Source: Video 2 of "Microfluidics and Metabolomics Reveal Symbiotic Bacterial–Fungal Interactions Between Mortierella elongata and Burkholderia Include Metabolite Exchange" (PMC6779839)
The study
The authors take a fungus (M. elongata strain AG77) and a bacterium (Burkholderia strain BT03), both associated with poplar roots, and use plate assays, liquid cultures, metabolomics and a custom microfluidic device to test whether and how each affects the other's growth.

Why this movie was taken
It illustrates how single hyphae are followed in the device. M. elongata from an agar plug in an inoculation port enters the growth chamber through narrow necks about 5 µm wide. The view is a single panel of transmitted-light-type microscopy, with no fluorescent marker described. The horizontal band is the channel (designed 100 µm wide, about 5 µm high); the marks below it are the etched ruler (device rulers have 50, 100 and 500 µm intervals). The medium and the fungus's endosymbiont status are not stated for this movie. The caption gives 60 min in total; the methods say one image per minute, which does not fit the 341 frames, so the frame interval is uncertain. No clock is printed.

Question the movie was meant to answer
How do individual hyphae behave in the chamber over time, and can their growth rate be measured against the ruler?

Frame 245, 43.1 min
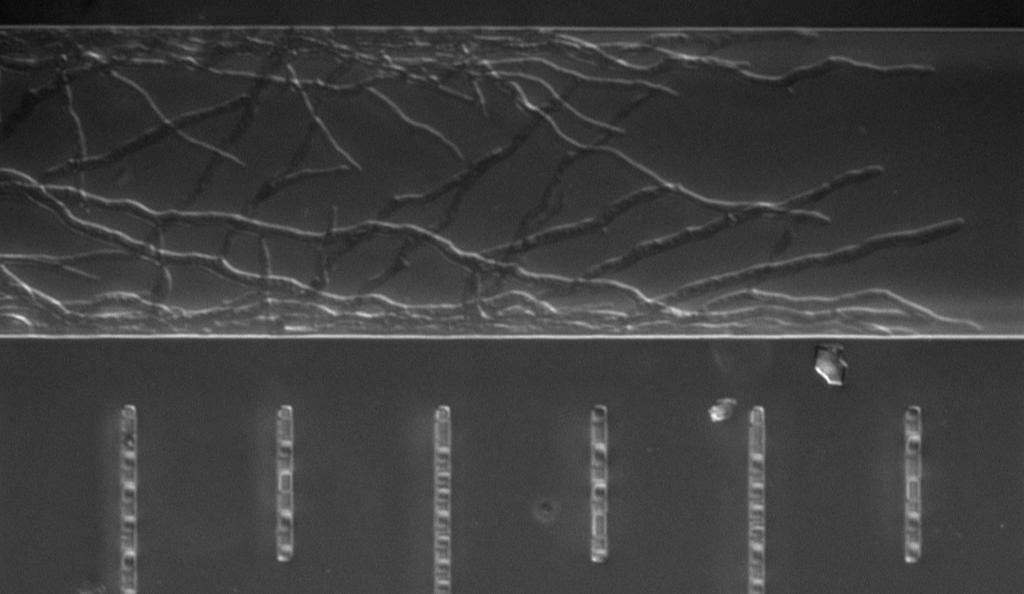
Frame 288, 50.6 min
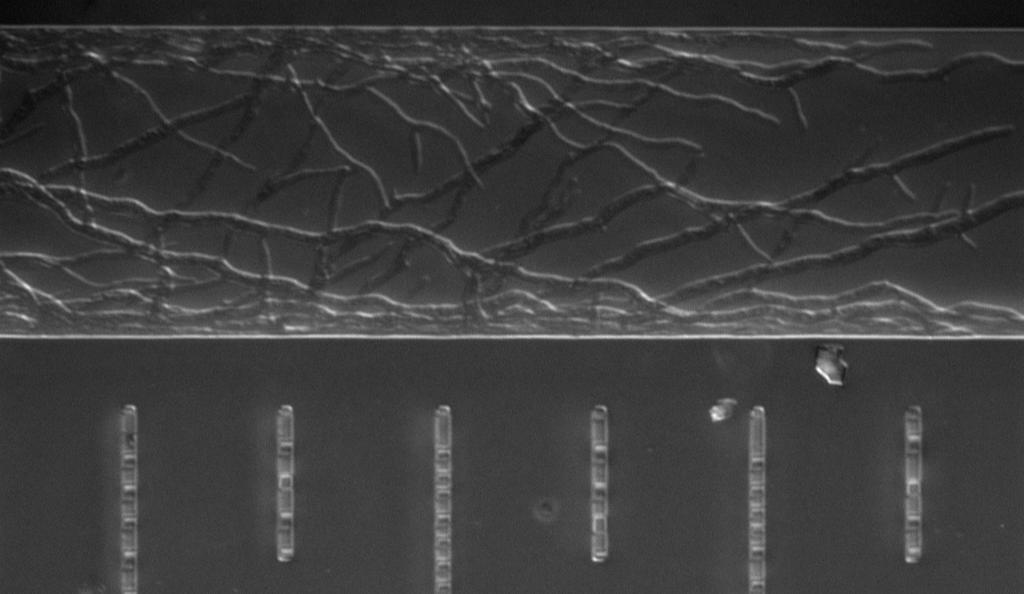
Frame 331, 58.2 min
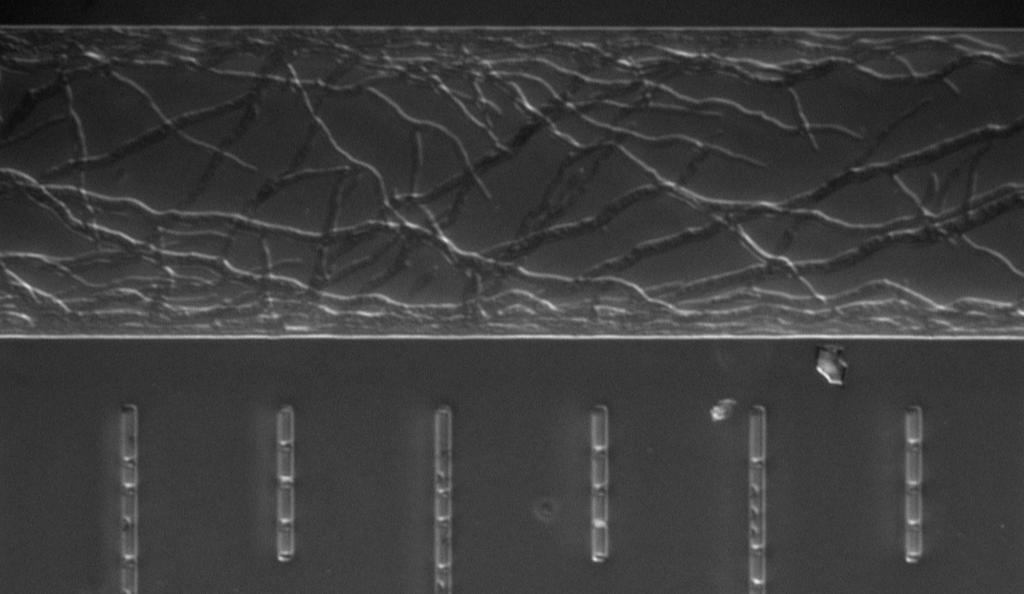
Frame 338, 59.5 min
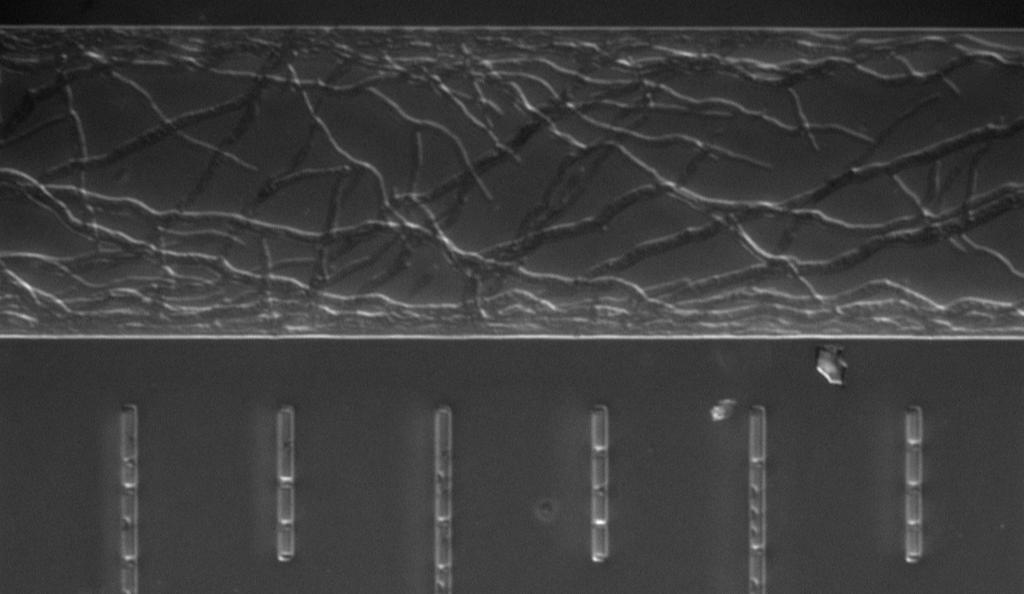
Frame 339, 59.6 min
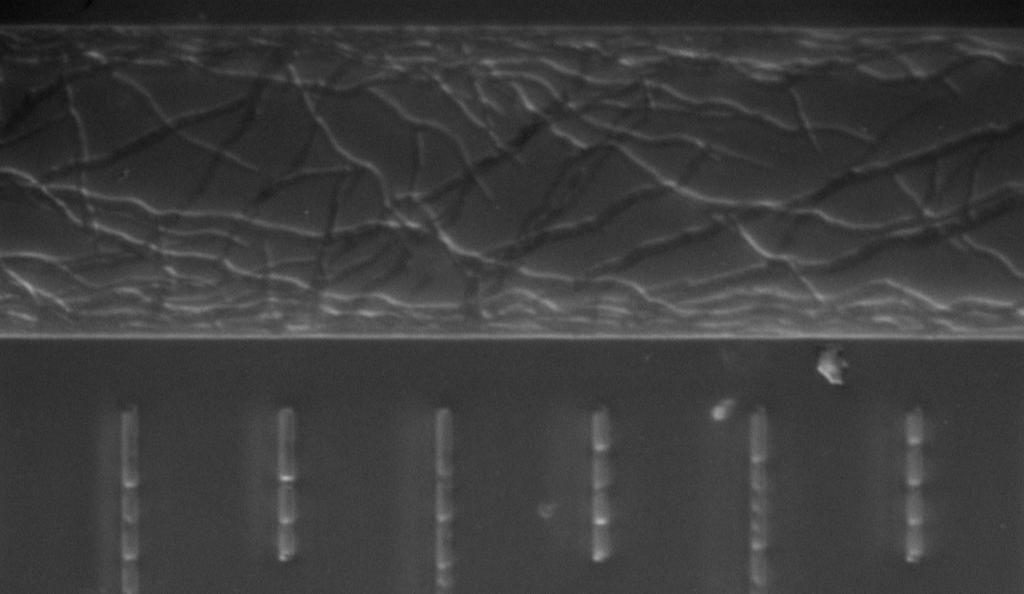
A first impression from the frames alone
New branches emerge at hyphal contact points within minutes of contact. Seen: the uppermost fan branch meets and passes its neighbour at about 37-40 min, and spurs show beside that crossing by about 42.7-44.5 min. The descending hypha reaches the crest of the uppermost fan branch at about 42 min. A small bump shows at that node by about 44.5 min, and an ascending branch with a bright tip later extends from it and nears the hypha above (about 49-56 min). Earlier, opposing branches arose where the two central hyphae run close (about 13-15 min). Inference: contact or close passing may trigger a new growth site, through mechanical stress, a diffusible signal or local vesicle accumulation. The alternatives are that the spurs are tips sliding out of the crossing, or that branches are simply dense enough to coincide with contacts.

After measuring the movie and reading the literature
Hyphal branches near crossings are probably coincidence
Two new side branches of a fungus do appear within a few micrometres of places where its filaments had just touched, but of nine branches mapped on three filaments six arose well away from any earlier touch, about what chance placement would give.

A fungal hypha grows at its tip and makes side branches some way behind it. The first reader saw two side branches arise where hyphae had just touched, and asked whether touch triggers a branch.

What is missing comes first. Blind scoring, other chambers and optical sections were not available, and the companion movie cannot resolve single hyphae. The cause is therefore untested; what could be tested is whether branches sit near contacts more than chance.

The branches are real. On the middle fan branch a spur begins at frame 232-233, about 25 frames after its neighbour's tip arrived and 1.3 µm from where contact began. It is not that tip, which is followed elsewhere, and it sits about 11 µm behind the visible crossing, which never branches. At the crest of the upper branch a bump shows about 9 frames after the descending hypha lands. That hypha slides underneath and continues, and the bump's parent cannot be decided. The earlier opposing branches arose while their parents were about 12 µm apart, so they are not contact cases.

Of nine branches mapped on three hyphae, three lie within 5 µm of an earlier contact and six do not; eight of eleven contact records gave no nearby branch. Random placement gives 2.3 of nine, or 2.6 if only hypha of suitable age is allowed (p=0.43, 0.52). The test does detect branches deliberately placed on contacts, and shifting my hand annotations never made it significant.

Some numbers lean the other way. Within 25 frames of contact there are two branches against 0.65 expected (p=0.10; p=0.30 age-matched), and one variant reached p=0.058. But these cases drew the eye, and nine branches give little power. A modest contact effect is not excluded.

Near-contact sites did not branch sooner behind their own tips: 34, 50 and 55 frames, against 15-28 and one at 47 elsewhere. I also tried bends as the cause. The crest did sharpen before contact, but the middle branch has 13-14 bends and three branches, and two lower-branch sites lay away from any bend, so this is not supported.

The best account is ordinary subapical branching in a crowded channel. The source paper says the device loses branching phenotypes and uses the movie for growth rate; its device figure marks no contacts. The nearest opened paper, PMC12109565, already separates stochastic from obstacle-induced branching. The finding scores low.

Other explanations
1. Contact triggers a new growth site. FOR: timing and distance at MF x=731 and UF x=680 (2 of 9 branches). AGAINST: no excess clear of chance, 8 of 11 contact records unbranched, crossing at x=765 unbranched. About 0.12.
2. Spurs are crossing tips, or D's tip splits on UF. FOR: D slides under UF and shows as a second line; the crest bump's parent is unresolved. AGAINST: at MF x=731 the UF tip is elsewhere and D arrives only at about frame 277. Under 0.05 for the MF spur, about 0.2 for the crest bump.
3. Bends set branch sites. FOR: some branches sit at visible bends; the crest bend sharpened from about 0.9 to 1.6 px before D touched. AGAINST: tested and not supported. MF shows 13-14 bends of 0.8 px or more and only 3 branches; LF x=932 and 962 lay 22 and 13 px from the nearest bend just before branching; the LF bend grew with its branch, not before it. The ridge tracing is noisy near other hyphae. About 0.05.
4. Overlap brightening mistaken for growth. AGAINST: both spurs lengthen over tens of frames. Under 0.02.

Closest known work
Nearest opened: PMC12109565 (in part): separates collision-induced from stochastic branching in Pycnoporus, Neurospora and Armillaria in microfluidics. Same: both kinds of branching in confinement. Differs: collisions are with solid obstacles, other species. What is left as new: only that nine branches in one Mortierella chamber fit branching unrelated to sister contact; not a discovery.
PMC6613077 (opened at branching passages): Neurospora; a blocked tip splits on an obstacle. Differs: here a hypha is touched on its side.
PMC7481688 (in part): side walls influence branching of Talaromyces and Neurospora; qualitative.
PMC3068686 (opened by keyword, no match): Neurospora fusion mutants; no comparison obtained.
PMC7035296 (abstract only): branching and anastomosis rates in Podospora. PMC8480888 (abstract only): branching frequency of fourteen fungi in mazes.
Recalled, not tested: side branches induced by an approaching tip before fusion in ascomycetes; checks retrieved no paper stating it.

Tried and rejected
Threshold tip tracks broke at crossings, so tip-pass times combine their clean part with readings from registered sheets. A fixed-threshold onset detector flagged three of five null sites; not used alone. Edge brightness at MF x=726-729 showed no precursor before the spur. Dropping the stump and UF x=530 gave the same answer. Bends as the cause: counted, not supported. Branches on C1 and C2 were left out of the chance test; the wall-hugging hyphae there overlap too much to list contacts.

